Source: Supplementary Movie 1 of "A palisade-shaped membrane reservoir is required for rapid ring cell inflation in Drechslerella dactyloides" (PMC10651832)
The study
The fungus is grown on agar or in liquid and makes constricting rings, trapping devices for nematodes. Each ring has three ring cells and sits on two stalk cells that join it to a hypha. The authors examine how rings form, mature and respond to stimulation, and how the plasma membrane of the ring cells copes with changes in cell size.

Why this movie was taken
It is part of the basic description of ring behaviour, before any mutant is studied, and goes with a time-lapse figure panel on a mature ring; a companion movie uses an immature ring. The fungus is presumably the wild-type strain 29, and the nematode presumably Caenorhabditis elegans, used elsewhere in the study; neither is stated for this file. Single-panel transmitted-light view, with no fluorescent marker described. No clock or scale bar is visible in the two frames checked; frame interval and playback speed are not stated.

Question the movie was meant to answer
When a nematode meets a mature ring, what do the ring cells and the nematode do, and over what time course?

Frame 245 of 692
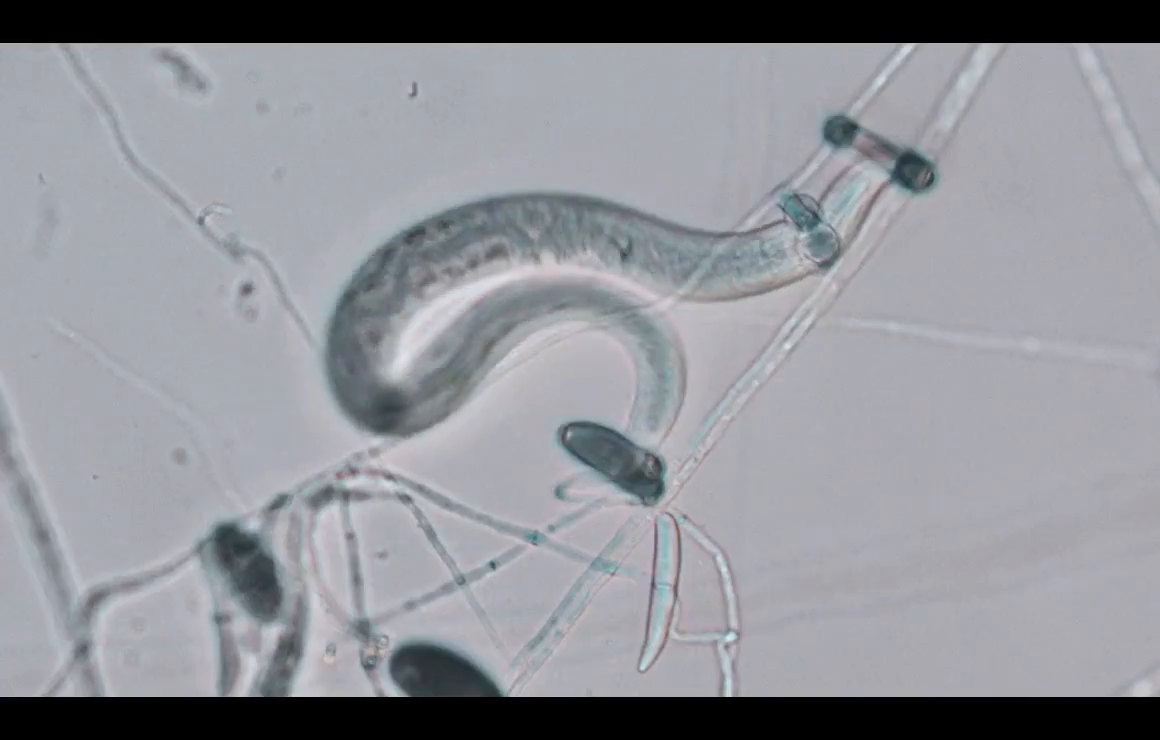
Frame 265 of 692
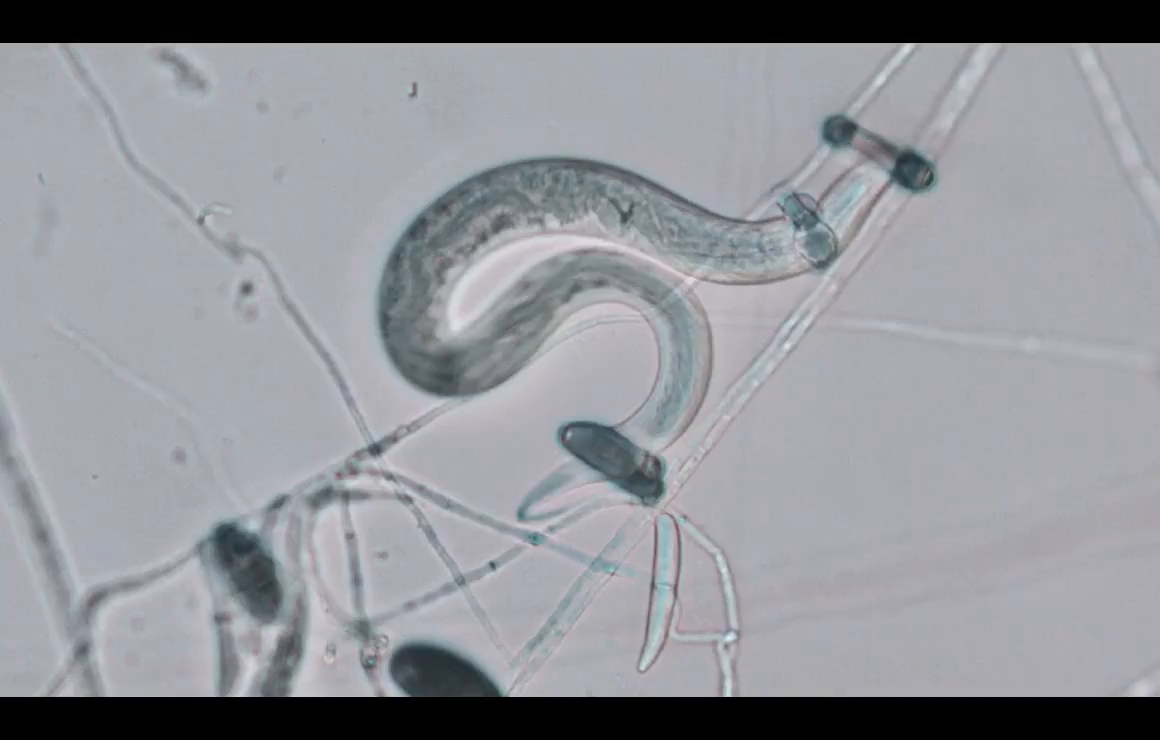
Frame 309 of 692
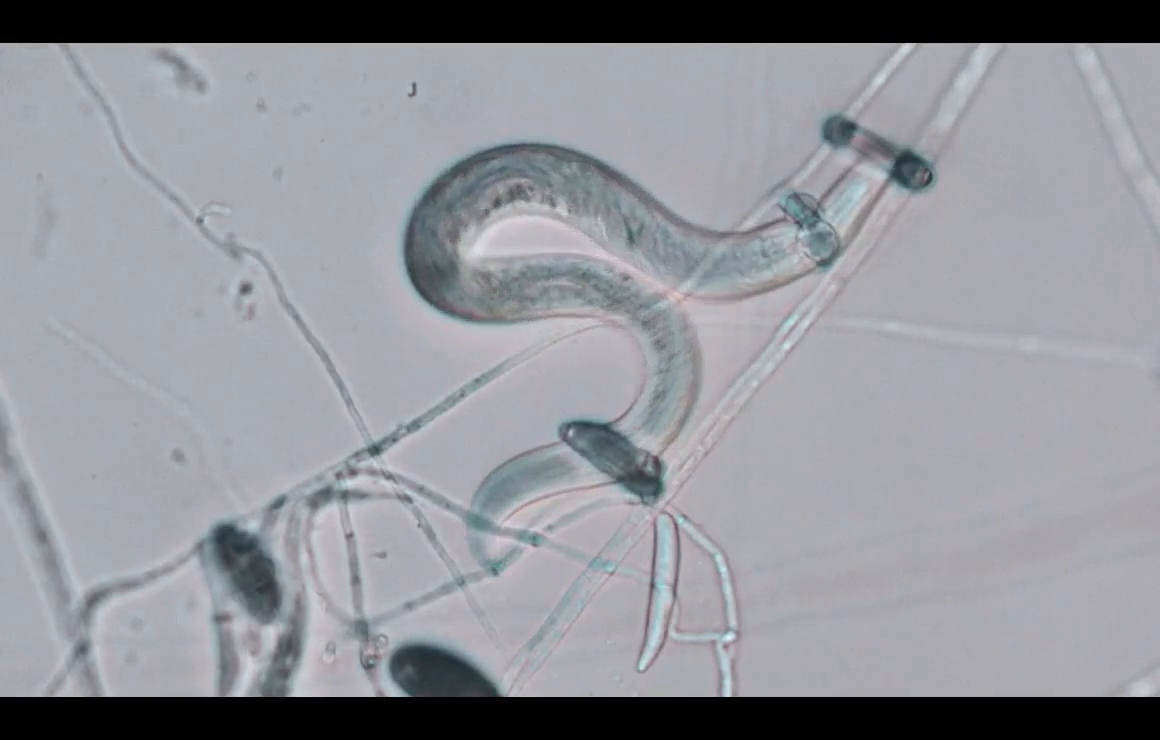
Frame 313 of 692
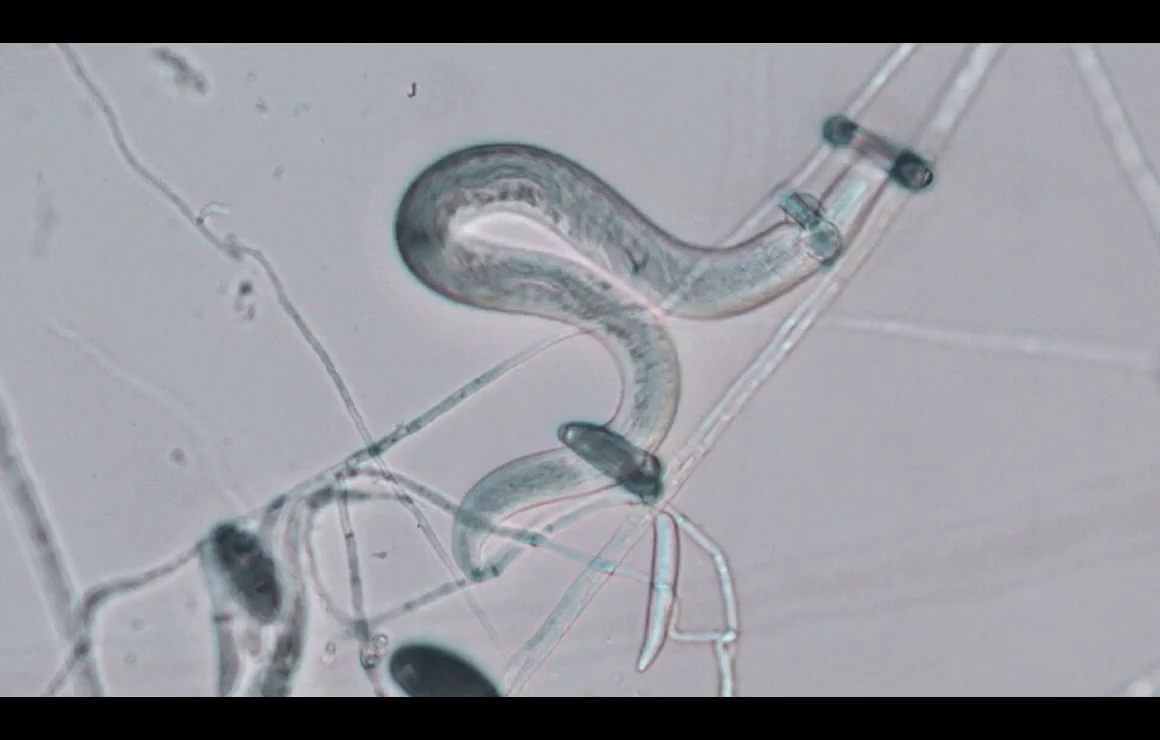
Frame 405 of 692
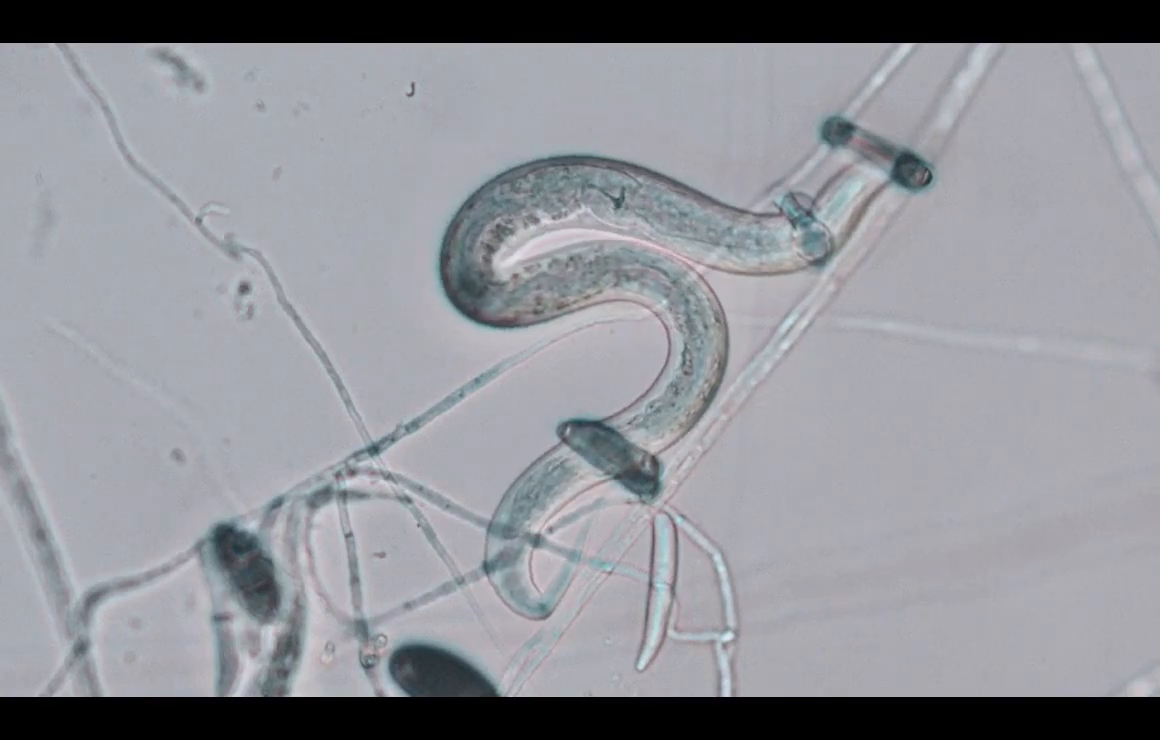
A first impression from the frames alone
A threaded ring tolerates hundreds of frames of sliding and a violent thrash, then fires. Seen: the tail enters the ring at about frames 237-245. Progressively thicker body slides through it, and the worm thrashes at about 485-487, yet the ring cells stay dark and slender until about 609-615. The same ring then swells fully, so it was competent. Established: contact with the inner face of a mature ring is the usual trigger, and inflation itself is very fast. Inference: simple touch, sliding or a brief jerk is not sufficient here. The ring may integrate load over time, need a threshold of radial strain, or have a long variable latency. It may also have matured or become sensitised during the recording. The background does not predict this long tolerance.

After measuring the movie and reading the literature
Fungal noose closes well after worm enters
In all four noose closures examined, a nematode-trapping noose stayed open for at least about 100 video frames after the worm was inside it, and in one of them for about 370 frames while the worm's tail slid through; what finally sprang the trap was not tested.

What made the ring close is untested: contact with its inner face, the lumen, force and real time could not be measured in this nearly edge-on, unclocked view. What is seen is the delay.

The constricting ring is a noose of three cells that swell inward to grip a nematode. In the main movie's second ring the captive worm's tail is through by 237-245, and the ring stays dark and slender until 605. Its outline first changes at 605-607, and its outer span falls from 114 to 91 px by 651. The delay is about 370 playback frames; near-duplicate frames prevent conversion to seconds.

A lag occurs in 4 of 4 closures examined. The first ring holds a head at frame 1 and swells at 115-117. Movie 5 (wild type) takes about 115 frames and Movie 7 (complemented strain) about 105. The long tail-first delay is one event.

Before the second ring fired, body diameter above it rose from 55 px to 61. A pull-through seen at 551-577 was followed by about 30 nearly still frames, then firing. This fits the stimulus the Methods already name, entry and rubbing against the inner lining, with a tapering tail rubbing lightly at first.

Several measurements go against a simple girth or strain threshold. The gain in diameter is only about 10% and partly early. The chord was already 61-65 px at 371-484 without firing. Patch motion was larger in the bins starting at 305 and 485 than just before firing. The ring did not widen beforehand. In Movie 7 and in the first ring the lumen looks filled long before closure. The jerk at 485-487 is little larger than one at 313, so 'violent' is overstated.

I therefore give rubbing with a lag about 50%, a long variable latency about 25%, and integration or sensitisation about 15%. Maturation during the recording and absent contact remain small possibilities.

Fig. 1m stops at the first ring's capture and gives no times; Fig. 4j-l is also untimed. Supplementary Fig. 1, read by its legend, gives end-point percentages. The nearest opened work, the source itself, names the trigger; DdVam7 gives inflation speed. Neither, in what I read, gives entry-to-closure lag. The classic work cited as reference 31 was not available and may describe it. This is a real, modest observation: a new case of a known kind.

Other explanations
1. Long, variable latency after early contact, with no load threshold (about 25%). For: Movie 7 and the first ring stay open although they look filled. Against: contact onset cannot be timed, so this is not shown either.
2. Integration of repeated rubbing, or sensitisation (about 15%). For: slides and two jerks (313, 485-487) precede firing without themselves firing the ring. Against: the body was nearly still for long spells (371-484, 577-605), and no intermediate ring state is visible. One event cannot separate it from the best explanation.
3. The ring became competent during the recording (about 5%). For: firing is late, and maturation is gradual (about 5 h). Against: the recording is likely seconds to tens of seconds (inferred from swelling lasting about 25-45 frames and the quoted 0.1-1 s), and the panel is labelled 36 h. Not excluded.
4. No inner-face contact until just before firing (about 5%). For: the lumen is not seen face-on and its size is unmeasured. Against: a body about 55 px wide from about 300 inside a ring of 115 px outer span, with lateral jerks.

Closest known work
Nearest: PMC10651832 (source, opened): same fungus and movies; names rubbing as the trigger. Left as new: only that entry and closure are separated by about 100 frames or more in 4 of 4 closures, and about 370 in one tail-first case. PMC9769606 (DdVam7, passages): wild-type rings triple in size 'within seconds' when a nematode enters, large vacuole within ~2.5 s of inflation; no entry-to-closure delay found. PMC3924618 (D. stenobrocha genome, passages): closure within 0.1 s; no delay found. PMC10607529 (calcium uptake, passages): fewer inflated rings after knockdown; no kinetics found. Ref. 31 of the source (the classic ring-mechanism work) was not found in the open archive and not read; it may already describe the lag.

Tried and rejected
Background-subtracted widths: contaminated by the thick hypha and not used; replaced by cuticle-line tracking, which still fails before 291. Ring thickness at the free limb: confounded by the pale body showing through. Ring widening as radial strain: none seen. Largest movement just before firing: not supported by patch motion, so the pull-through rests on inspection. Splice at 485-487: rejected, blur present. Absolute time: not recoverable. Girth in the other three closures: not measured; lumen diameter: not measured. The first reader's onset of 609-615 is slightly late (605-607).

